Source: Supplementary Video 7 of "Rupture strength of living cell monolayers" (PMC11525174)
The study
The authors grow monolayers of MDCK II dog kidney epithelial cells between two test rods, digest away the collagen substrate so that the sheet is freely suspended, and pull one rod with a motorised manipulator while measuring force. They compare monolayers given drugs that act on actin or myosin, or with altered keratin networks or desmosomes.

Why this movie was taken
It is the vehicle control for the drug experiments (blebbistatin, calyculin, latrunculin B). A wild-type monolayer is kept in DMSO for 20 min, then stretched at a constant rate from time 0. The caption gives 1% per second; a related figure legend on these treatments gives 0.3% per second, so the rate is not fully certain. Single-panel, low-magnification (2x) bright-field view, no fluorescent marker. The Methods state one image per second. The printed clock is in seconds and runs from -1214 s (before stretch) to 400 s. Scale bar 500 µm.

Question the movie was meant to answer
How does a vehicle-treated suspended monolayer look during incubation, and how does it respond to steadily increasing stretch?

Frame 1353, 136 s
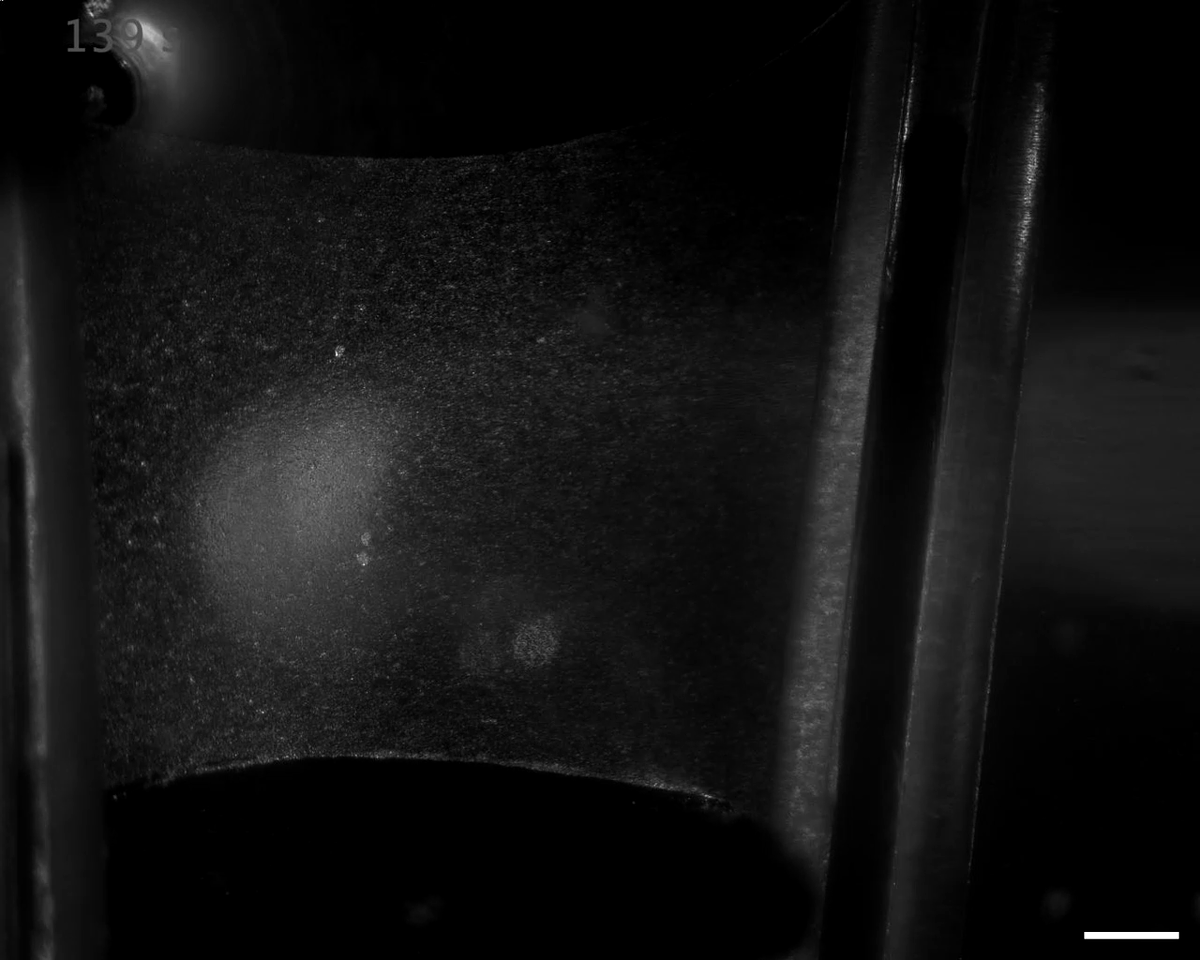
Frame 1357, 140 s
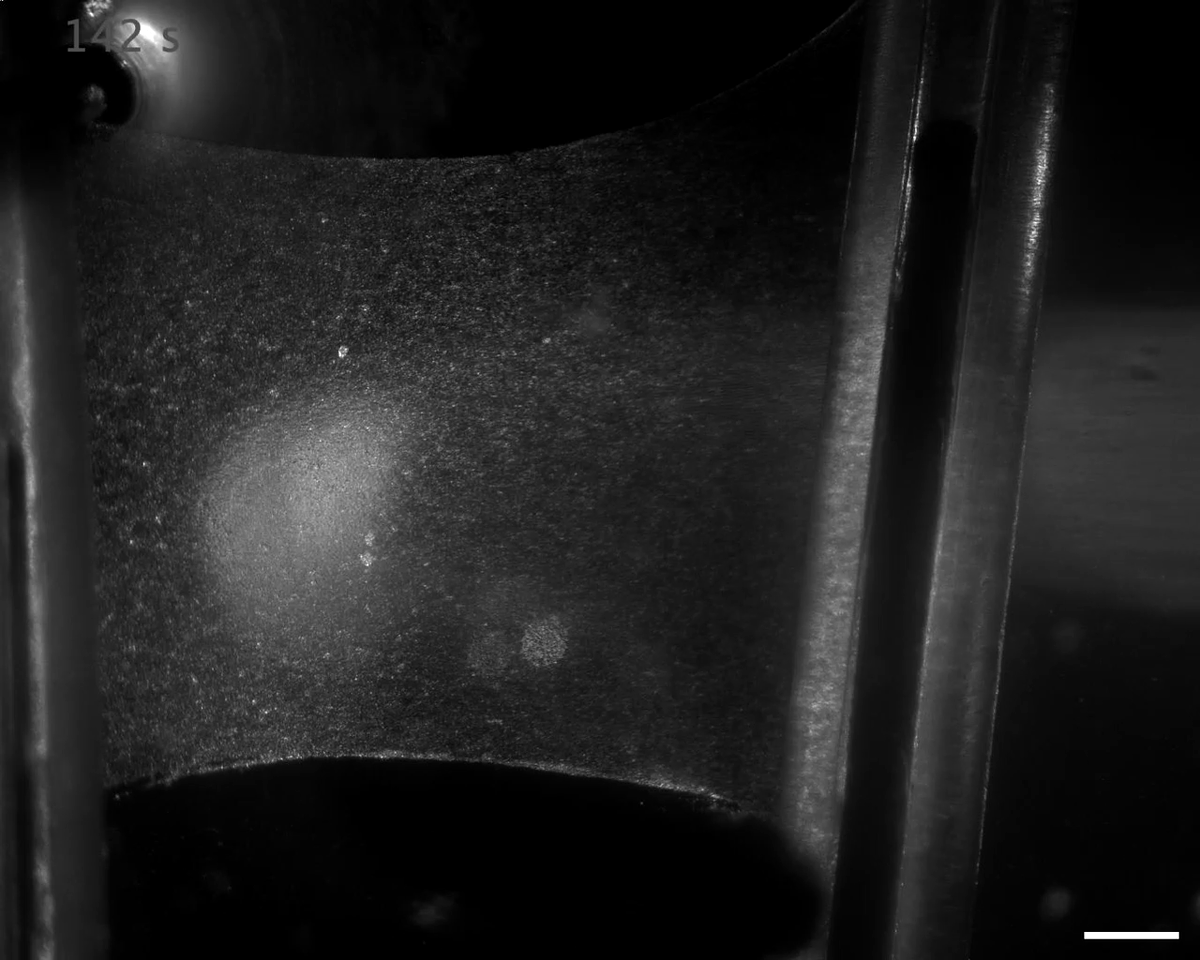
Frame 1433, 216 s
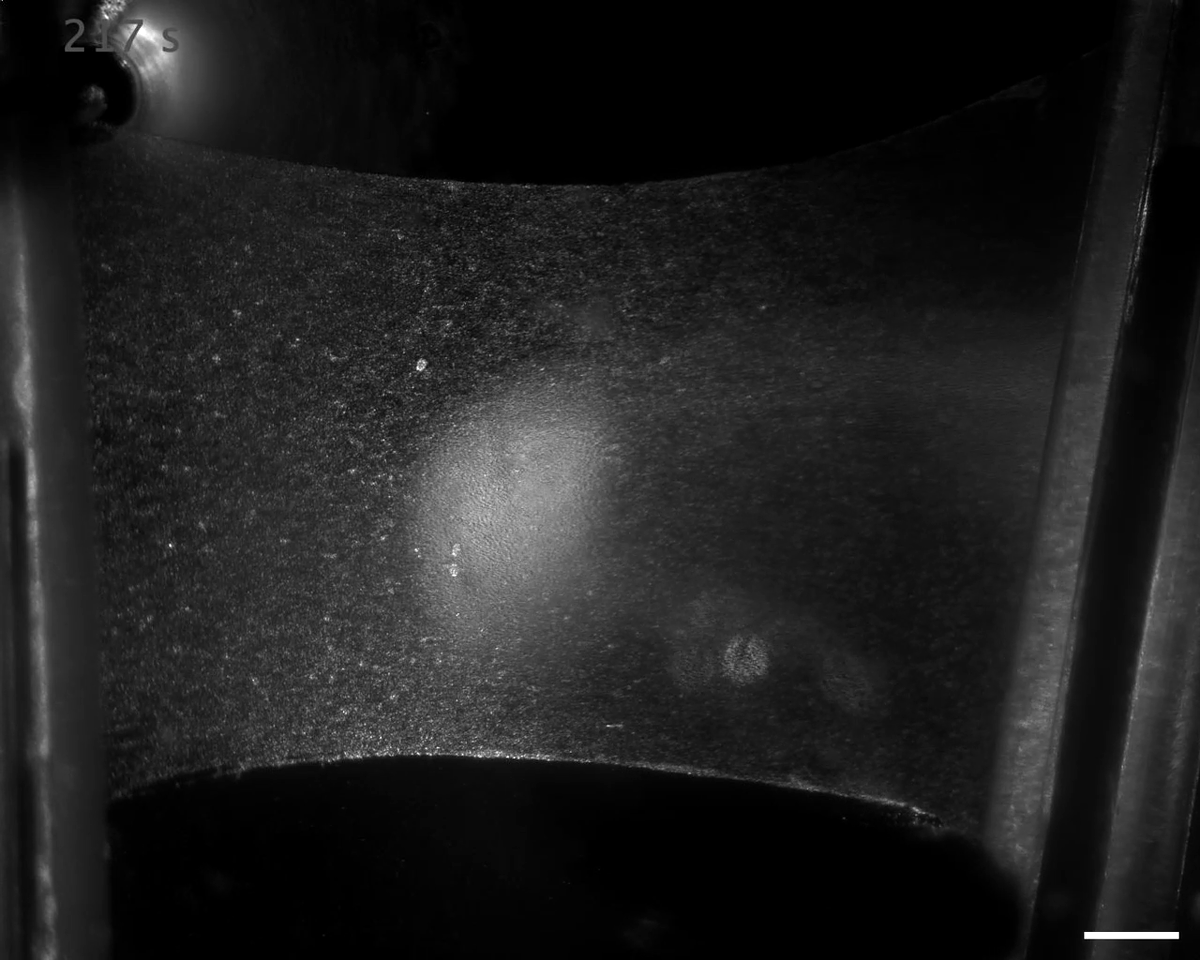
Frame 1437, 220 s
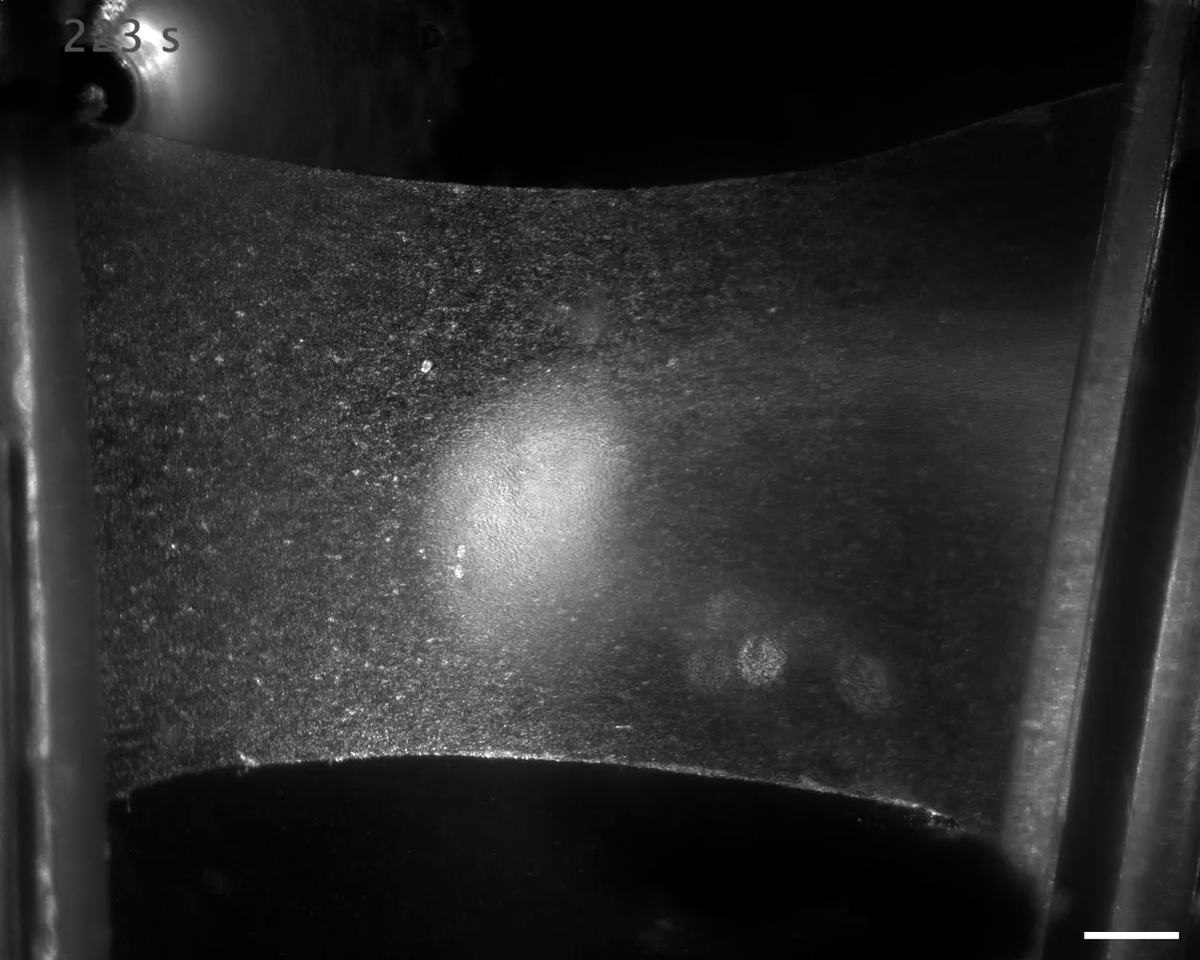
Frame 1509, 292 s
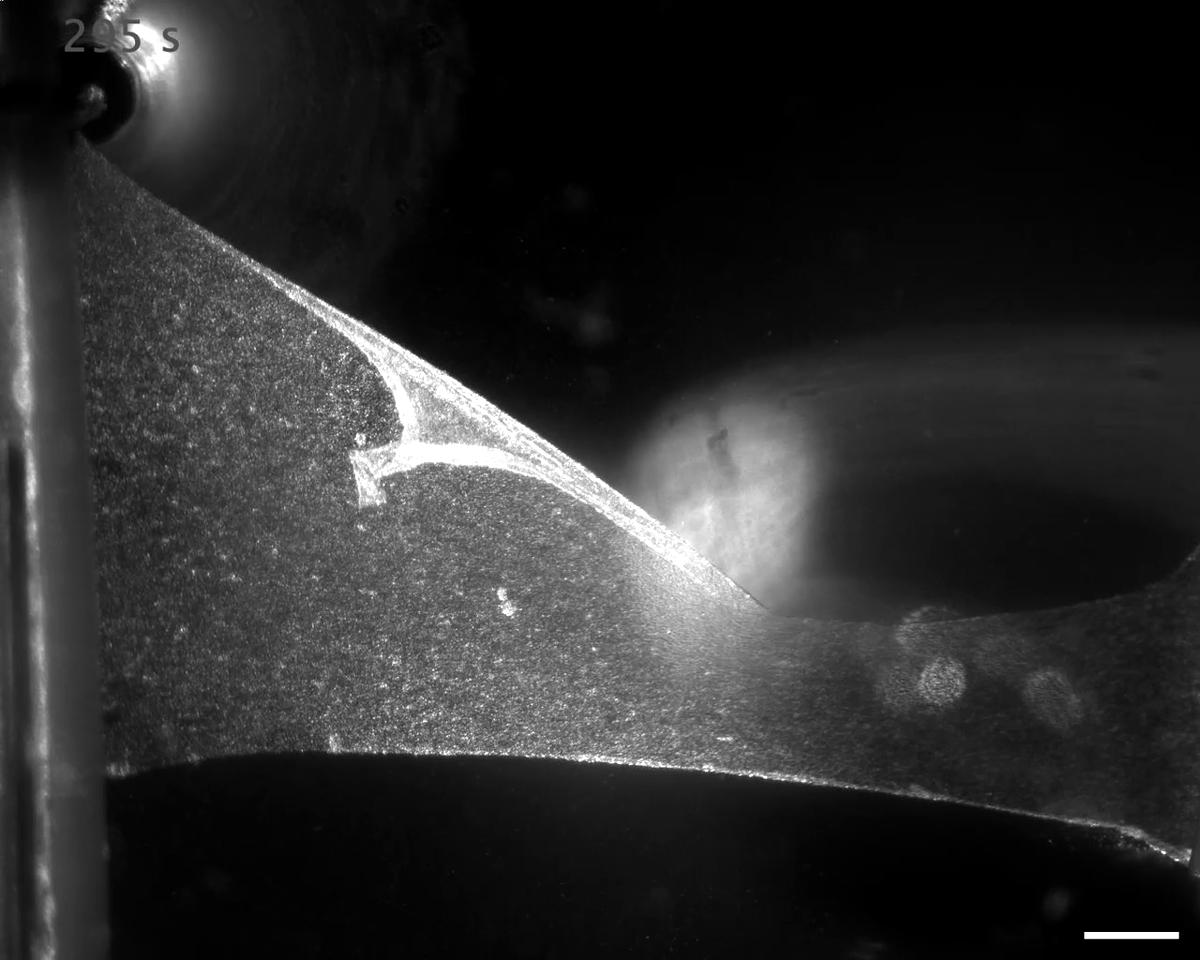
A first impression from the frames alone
Rod-side zones supply a disproportionate share of the lengthening. Earlier tracking showed about 0.5 of 1.2 mm added between 142 and 217 s coming from short zones beside the rods, while interior cells stretched evenly by only about 20%. Either cells there are extremely stretched, or sheet feeds off the rod surface. Rod-to-rod strain then overstates cell strain, which matters for any modulus or rupture strain computed from rod position.

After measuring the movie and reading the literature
Hidden sheet emerges from rods during stretch
When this suspended cell sheet is pulled, its visible cells stretch almost evenly, but part of the added length is sheet appearing at the rod edges, so strain measured edge to edge from the rods is larger than the strain of the visible cells.

A sheet of cells held between two rods is usually assigned the strain of the rods. I asked whether visible cells in the vehicle control stretch that much. What happens behind the rods could not be viewed, so the cause stays inferred.

Within the free sheet stretch is nearly even. Between frames 1360 and 1435 texture moves along an almost straight line from rod to rod, about 19-20%. On three rows the slope is up to 9% steeper near a rod, on two it is shallower at the moving rod. The line does not meet the rods: on 6 of 6 rows it ends in a step, 30-39 px at the left and 26-52 px at the moving rod, about 0.44 of 1.2 mm on the upper rows. The first reader's amounts are right, but "zones" are better described as sheet appearing at the edge. Kymographs show texture starting there, and synthetic ramps return known feed, including zero.

The rods differ over time. At the left, after the first window, the step is what a fixed hidden margin of 0.3-0.4 mm would give; cells cover part of the cylinders. At the moving rod the step is near zero at 37-82 s, then climbs to 25% of rod motion, more than a fixed margin gives.

Edge steps and a later rise appear in 4 of 4 other movies, but not uniformly. The moving-rod step exceeds what a margin of one rod radius could give in 2 of 4 movies (this one and Video 1); in Videos 11 and 10 it does not. The constant left margin fits this movie and Video 10, not Videos 1 and 11. With one movie per condition I compare no treatments.

Edge to edge, rod strain overstates cell strain: stretch ratio 3.03 against 2.36. With the centre-to-centre length of the Methods it would not, yet rod speed fits 1% per second only if l0 is near the free gap. In that case a modulus from rod motion would be about 2-fold low at 202-217 s; this is inference, as no force trace was matched.

Here the first hole opens beside the moving rod where the step is largest, and K14-R125C fails there too; Video 1 tears near mid-span.

The parts of the paper I read do not report this; several figures and the original device papers were not opened. Clamp slippage is familiar in tissue testing. This is a useful caution about strain, more than new biology.

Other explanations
1. Extreme stretch in a visible zone beside the rods. Against: the jump lies at the edge within the patch size, about 20 px or 0.1 mm. For: slopes near the rods up to 9% above the middle on some rows. About 10%; a band a few cells wide is not excluded.
2. Tracking artefact at the edge. Against: steps are extrapolated from interior fits, zero synthetic feed gives 0 px, and Video 1 gives -0.6 to 1.8 px in its early windows. About 3%.
3. Pure geometry: fixed hidden margin, with rod tilt, rolling or focus change. For: fits the left rod here; the sheet near the moving rod is dim and out of focus; the moving rod tilts and the step varies along it from 52 to 26 px; steps in Videos 11 and 10 stay within a rod radius. Against: the growth at the moving rod here and in Video 1. About 25% as the whole story.
4. Hidden tearing before visible rupture, a form of the best explanation, about 15%. For: the first visible hole here is in the upper corner beside the moving rod (about 235-265 s), where the step is largest, and the K14-R125C sheet fails beside that rod. Against: in Video 1 the tear starts near mid-span although its late steps are the largest; Video 6 also shows a top-edge tear.

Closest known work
Nearest opened: PMC11525174 (source): same experiment, strain from rod displacement, feed and local strain not reported in the parts read. PMC4043320 (opened): strain measured cell by cell in MDCK sheets under AFM indentation; same idea of direct cell strain, but on gel and without rods.
Abstract only: PMC9041186, slippage at clamps as a recurrent unwanted influence in soft-tissue testing; PMC9202137, slippage and avulsion of tendon in clamps; PMC9833656, tensile testing with an optical strain sensor.
Not read: the original device papers (source refs 12, 13); searches missed them and one guessed id was not in the open collection. They may contain a strain-homogeneity check.
Left as new: a measurement of edge feed for this suspended-monolayer device, with its time course at each rod.

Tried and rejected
Visible rod-side strain zones: rejected in favour of a step at the edge. One fixed hidden margin for both rods: fails at the moving rod here; at the left rod it holds in 2 of 4 movies. Feed setting the rupture site: does not hold in Video 1. Treatment effect on feed: not attempted, one movie per condition. Automated edge following failed on Video 6, measured with hand-set edges instead. Long tracks seeded on the rod edge at frame 1213 were not used there because the edge captures them. My first draft gave a 1.6-fold modulus bias; with engineering strain the stretch ratios give about 2-fold edge to edge for 202-217 s, corrected here.

